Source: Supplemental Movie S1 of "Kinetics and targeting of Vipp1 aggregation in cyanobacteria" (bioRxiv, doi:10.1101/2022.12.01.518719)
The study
The authors follow Vipp1, a protein needed to build and maintain the photosynthetic (thylakoid) membranes, in living Synechococcus sp. PCC 7002, both during growth over several generations and after local laser stimulation in other experiments.

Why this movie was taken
It is the basic description of where Vipp1 sits during ordinary growth, with no laser stimulation. The strain carries Vipp1 fused to superfolder GFP in addition to the native Vipp1. Green is Vipp1-GFP; magenta is chlorophyll-a fluorescence, marking the photosynthetic membranes. Log-phase cells from liquid culture were moved to an agarose pad just before imaging and kept at 37°C under red growth light (640 nm, 150 µmol photons per m² per s). Single wide-field view, 100x objective, starting with two separate cells. Frames are 30 min apart; 36 frames, so about 17.5 h if none are missing. No clock is printed. Scale bar 5 µm.

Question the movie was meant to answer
How is Vipp1-GFP distributed within cells as single cells grow into microcolonies, and does this differ over time or between related cells?

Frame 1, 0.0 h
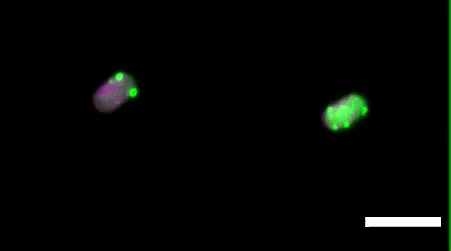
Each of these Synechococcus cells is a short rod, about 3 µm long, that lives by photosynthesis on thylakoid membranes, which it must enlarge and share out at every division. Chlorophyll-a fluorescence reports those membranes. Vipp1 helps build and maintain them. From other work, it is a bacterial relative of the ESCRT-III membrane-remodelling proteins: it binds lipids and assembles into large rings, rods and clusters, so a cell can hold it both as a dispersed pool and as bright puncta. The movie asks how that balance behaves as two cells become microcolonies under steady red light, and whether relatives share it.

The two founders already differ. One keeps little dispersed Vipp1-GFP, with two strong puncta at the cell edge near one end, while its chlorophyll stays visible through the rest of the cell. The other carries abundant Vipp1-GFP throughout its body as well as several peripheral puncta, and its slight waist suggests it may be preparing to divide. The brighter cell probably contains more Vipp1-GFP overall, rather than just less of it in puncta, perhaps from different expression or a stress response to transfer onto agarose. Wide-field blur prevents separating cytoplasmic Vipp1 from Vipp1 on thylakoid surfaces, and one frame cannot show whether these states last.

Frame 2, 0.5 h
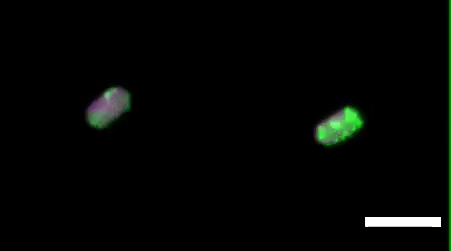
The founders redistribute their Vipp1 within half an hour, in opposite directions. The low-Vipp1 cell no longer shows its two strong puncta: only a weak patch remains along one flank near that end, and faint Vipp1-GFP now tints the opposite end. Its puncta probably disassembled into smaller complexes, consistent with other work showing that Vipp1 assemblies are dynamic. Because the rest of the cell brightens only slightly, some puncta may instead have left the focal plane or bleached.

The Vipp1-rich cell goes the other way. Its fairly even pool becomes patchy, with broad accumulations at both ends, strongest at one, and another near midcell. Vipp1 is probably gathering at membrane regions near the poles, perhaps while the cell adjusts to agarose and light. Neither cell has divided, and the waist has not deepened, so imminent division is not supported. The puncta pattern is therefore changeable, while the difference in overall Vipp1-GFP between the two cells persists.

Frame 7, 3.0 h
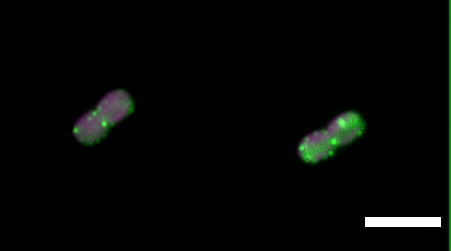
Both founders are growing and dividing: each lengthens from about 3.5 to nearly 5 µm and pinches at midcell, the Vipp1-rich cell visibly from about 1.5 to 2 h and its neighbour slightly later. The waist is probably driven by the FtsZ division machinery, unlabelled here. Chlorophyll fills both halves, so thylakoids expand with the cell; neither pair has clearly separated.

Vipp1 puncta are short-lived. The low-Vipp1 cell shows one at its flank at 1.5 h, two elsewhere at 2 h, and little but a weak one at 2.5 h. Puncta probably assemble and disperse within half an hour, though movement or focus could contribute. The opposite shifts at 0.5 h now look more like this turnover than lasting responses.

Both cells now have puncta beside the constriction and near the poles, perhaps where membranes are being remodelled, but one frame cannot establish recruitment to division sites. The Vipp1-rich cell has dimmed, through dilution, turnover or bleaching, narrowing the difference.

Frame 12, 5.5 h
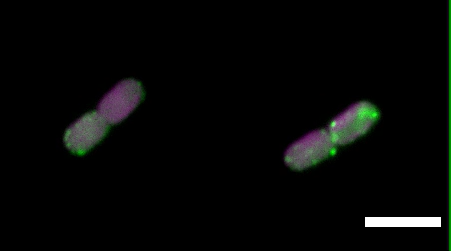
Both dividing cells are finishing their first division. The pairs lengthen from about 4.5 to 5 µm to 6.5 to 7 µm, and the sisters meet only at a thin junction. Cytokinesis is probably complete or nearly so, though this view cannot prove it. Chlorophyll extends through all four sisters, so each has inherited thylakoids. In one Vipp1-rich sister, however, it is about twice as strong along one flank as in the interior, while the sister becomes almost even by 5.5 h, so the two differ in thylakoid layout.

The sisters also hold different amounts of Vipp1. In the Vipp1-rich family, the evenly filled sister loses about 30% of its Vipp1-GFP between 3.5 and 4.5 h, while the flank-rimmed one keeps its level and a broad accumulation at its old pole. In the other family, one sister is nearly without puncta by 5.5 h and the other holds about 45% more dispersed Vipp1. Unequal inheritance, expression or turnover could explain this; bleaching alone should affect sisters alike.

Some puncta last: one at a new pole of the Vipp1-rich family is seen from 4 to 5.5 h, unless it reforms there between frames. Puncta beside the other family's junction at 5 h have gone by 5.5 h, so lasting recruitment to the division site remains unproven.

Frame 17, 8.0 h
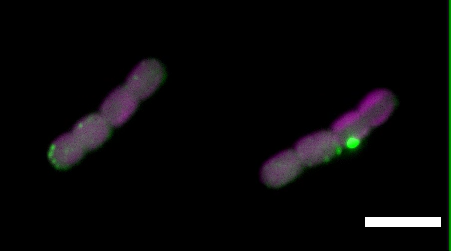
All four cells are entering a second division, about 5 h after the first waists appeared. Waists show by 7 to 7.5 h in three of them, and by 8 h in the Vipp1-rich sister. That family constricted first last time, so Vipp1 level does not predict division timing. Chlorophyll continues through every daughter half, but in the Vipp1-rich sister it still lies along the flanks, and dispersed Vipp1 peaks in the chlorophyll-poor interior between them, so much of that pool is probably cytoplasmic.

This sister forms a strong punctum at 6.5 h, disperses it by 7 h, then between 7.5 and 8 h gathers its Vipp1 into one far brighter assembly at the flank of its inner half. The dispersed pool halves even in the distant outer half, so dispersed Vipp1 has probably condensed there; bleaching would not create a new bright focus. What triggered it is not visible. In Synechocystis, Vipp1 forms puncta under membrane stress (PMC13351666), so a damaged membrane patch is a plausible cause. If the assembly lasts until separation, one daughter could inherit most of the Vipp1.

Elsewhere, brief puncta come and go, one beside a waist at 7 h gone by 7.5 h. The other family's Vipp1-richer sister shows Vipp1 at its old pole throughout, so some sites are repeatedly or stably occupied.

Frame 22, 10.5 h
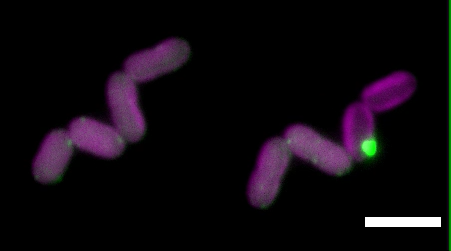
The second division finishes with a very unequal inheritance of Vipp1. The huge assembly persists for all 2.5 h in the inner daughter, near the pole facing its cousin; its peak is sharpest at 8.5 h, then lower as it broadens. Its sister's remaining dispersed Vipp1-GFP fades to almost nothing by 8.5 to 9 h and stays there. Vipp1 probably drained into the assembly before the septum sealed, though degradation or reduced expression could contribute. The other six cells keep their dispersed pools, so bleaching cannot explain the loss.

The assembly is unlike the ordinary puncta, which still flare near poles and junctions around 9.5 to 10 h and fade. It may be an inert aggregate, or Vipp1 held at a damaged membrane patch: in this study's laser experiments Vipp1-GFP also gathers at one edge site while the dispersed pool dims. This movie cannot tell which. Both depleted daughters retain chlorophyll, most clearly at their edges, a layout already present before the assembly formed, and elongate to about 4 µm, within the colony's range. Thus a dispersed Vipp1-GFP pool is not needed for short-term growth, although unlabelled native Vipp1 may remain.

Elongating cells push end to end, buckling both chains at their division junctions.

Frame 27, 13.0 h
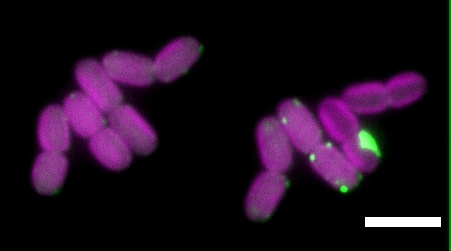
All eight cells pass through a third division, and the Vipp1-depleted pair keeps pace. Their waists appear last, around 12 to 12.5 h, but their mother also constricted last, so their cycle is about 4 h like the others. Low dispersed Vipp1-GFP therefore does not visibly slow division, though native Vipp1 may compensate. Growing daughters now fold alongside one another, turning chains into clusters.

The giant assembly becomes an elongated wedge, about 1.5 µm long, along the cell's flank, now beside the outer daughter, leaving its sister with very little Vipp1-GFP. One cell thus inherits it again at this division, while its spreading shape shows that it is not rigid. The other depleted cell begins to recover: its dispersed Vipp1-GFP rises from near zero at 10.5 h to about half that of Vipp1-containing cells at 13 h. It probably makes new protein, since the assembly lies in a separate cell. A patch it shows at 12 h, gone by 12.5 h, means it can also gather this Vipp1.

The neighbouring cousin lineage switches on many puncta. They appear at 11 h, while the mother is still pinching; one daughter then has several at 12 h and a strong polar one at 12.5 to 13 h, while the other gains clear ones only at 13 h. Sisters thus assemble Vipp1 on separate schedules.

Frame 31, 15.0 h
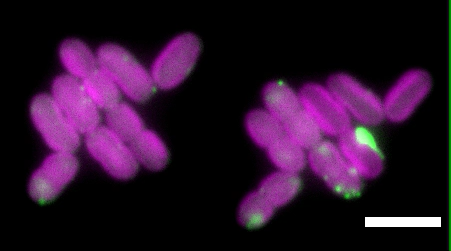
The microcolonies are entering a fourth division, with waists appearing from about 14.5 h and deepening by 15 h in several Vipp1-containing cells of both families. The first assembly's descendants show no clear waist yet, but they constricted last before, so this is not evidence of a delay. The pair that did not inherit the assembly keeps refilling: its dispersed Vipp1-GFP rises from about half to about four-fifths of the level in Vipp1-containing cells. Recovery from depletion thus takes roughly 6 h. Its chlorophyll stays at the edges, so restoring Vipp1-GFP does not even out the thylakoid layout in this time.

Vipp1 can occupy one pole persistently while its puncta rearrange. The many-puncta cell holds Vipp1 at the same pole throughout, as one to several foci, while its other puncta shift between frames. Its sister loses most of its puncta by 14 h and then shows single ones at different sites, supporting separate schedules. The end cell of the other family keeps polar Vipp1 from 13.5 h, and the end cell of this family gathers a broad patch at its outer end at 15 h. These are probably old poles, perhaps with favourable membrane sites. Waists show no consistent Vipp1 recruitment.

The giant assembly draws out a thin tail along the flank but stays in one cell, consistent with slow exchange.

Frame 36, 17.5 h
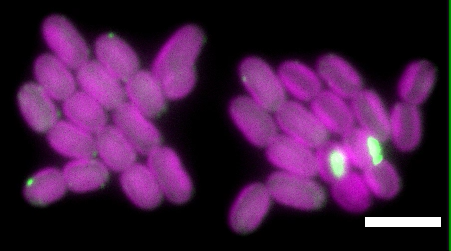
A second cell now condenses its Vipp1 into one giant assembly. This is the many-puncta cousin beside the first bearer: between 15 and 15.5 h its puncta and dispersed Vipp1-GFP give way to one very bright mass in its inner half, leaving the other half depleted. Vipp1 probably coalesced once local assembly outran disassembly, perhaps at damaged membrane, although rapid new synthesis could add to it. The mass persists to 17.5 h in the inner daughter as the cell divides, repeating the earlier unequal inheritance, and the emptied daughter shows no refilling in these 2 h. Heavy puncta formation may precede such collapse, but many cells form puncta without it.

The first assembly also changes: from 16 h it splits into a large and a smaller lobe as its bearer pinches, the smaller one reaching the junction. Most of it stays with the inner half.

Most cells finish the fourth division at about 16 to 17 h, including the cells depleted by the first event. Of these, the pair that lost the assembly at the second division now has much of its dispersed Vipp1-GFP back, and one pair shows faint puncta at 16.5 h. The slowest divider is a Vipp1-containing cell in the other family, just constricting at 17 to 17.5 h, so low Vipp1-GFP does not explain slow division.

Elsewhere puncta keep turning over, while one end cell repeatedly rebuilds foci around its outer pole.

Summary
Each cell enlarges its thylakoids as it grows and shares them at division, keeping Vipp1, which helps maintain these membranes, in a dispersed pool and in puncta. The two founders, one Vipp1-rich, each complete about four divisions in 17.5 h, roughly 4 to 5 h apart, except for one late cell still constricting. Chlorophyll reaches every daughter.

Most puncta appear and fade between frames, often at the cell edge, poles or junctions, while some poles hold Vipp1 for hours. The initial difference between founders narrows by 3 h. Between 7.5 and 8 h, one cell in the Vipp1-rich family gathers its Vipp1 into a giant assembly as it divides. One daughter inherits the assembly, and the dispersed signal falls sharply in both. At the next division one cell again inherits it; from 16 h it becomes two-lobed as that bearer pinches. A cousin does the same at 15.5 h. Depleted cells divide on a similar schedule, perhaps supported by unlabelled native Vipp1. The daughter without the assembly stays almost empty until about 10.5 h, and its descendants then refill to about four-fifths of the usual level by 15 h. Dispersed Vipp1-GFP in the other family roughly halves by 11 to 12 h, through bleaching, dilution or changed expression, then holds or rises slightly.

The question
The movie answers this partly. It clearly shows that Vipp1-GFP distribution varies over time and between relatives. Puncta rearrange within 30 min (0 to 3 h), founders differ at 0 h, and sisters differ from about 4 h. The strongest case is the giant assembly at 8 h, which leaves one daughter nearly without Vipp1-GFP while cousins keep dispersed Vipp1 and puncta. The difference is not permanent, because refilling takes several hours. The second assembly (15.5 to 17.5 h) shows this was not unique.

The movie does not settle whether puncta favour division sites, what triggers a giant assembly, or how puncta behave between frames. At 7 to 7.5 h dispersed Vipp1 peaks in the chlorophyll-poor interior of one cell, suggesting a largely cytoplasmic pool, but wide-field blur prevents proof. Two founders cannot show how common these states are, or how native Vipp1 behaves.

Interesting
1. Edge-concentrated chlorophyll marks the first assembly's lineage before the assembly forms. The Vipp1-rich founder has it from about 1 h, one daughter keeps it while the other evens out by 5 h, and the daughter that keeps it makes the assembly at 8 h. Its descendants stay rimmed even after refilling, so Vipp1-GFP loss did not cause the layout. An uneven thylakoid system might predispose to collapse, but the second assembly arose in the evened lineage. The order is clear; any causal link is a guess. Test with electron tomography and many tracked lineages.

2. Both giant assemblies arise in the Vipp1-rich founder's family, in cousin lineages. A heritable tendency, such as higher expression, could favour collapse, but two events could be chance. I am unsure. Test by tracking many lineages, varying Vipp1-GFP dose, and tagging Vipp1 differently to exclude a GFP artefact.

3. The first assembly lasts at least 9.5 h without visibly stopping its bearer's divisions, while the cells it emptied refill. It may be a poorly exchanging aggregate, or Vipp1 held at a damaged membrane patch. Laser-stimulated cells in this study gather Vipp1-GFP at one edge site, and the related Synechocystis protein forms liquid-like condensates in vitro and puncta under salt stress (PMC13351666). Persistence and refilling are clear; the nature is a guess. Test with FRAP, chaperone and membrane-potential markers, and growth measurements comparing bearers with sisters.

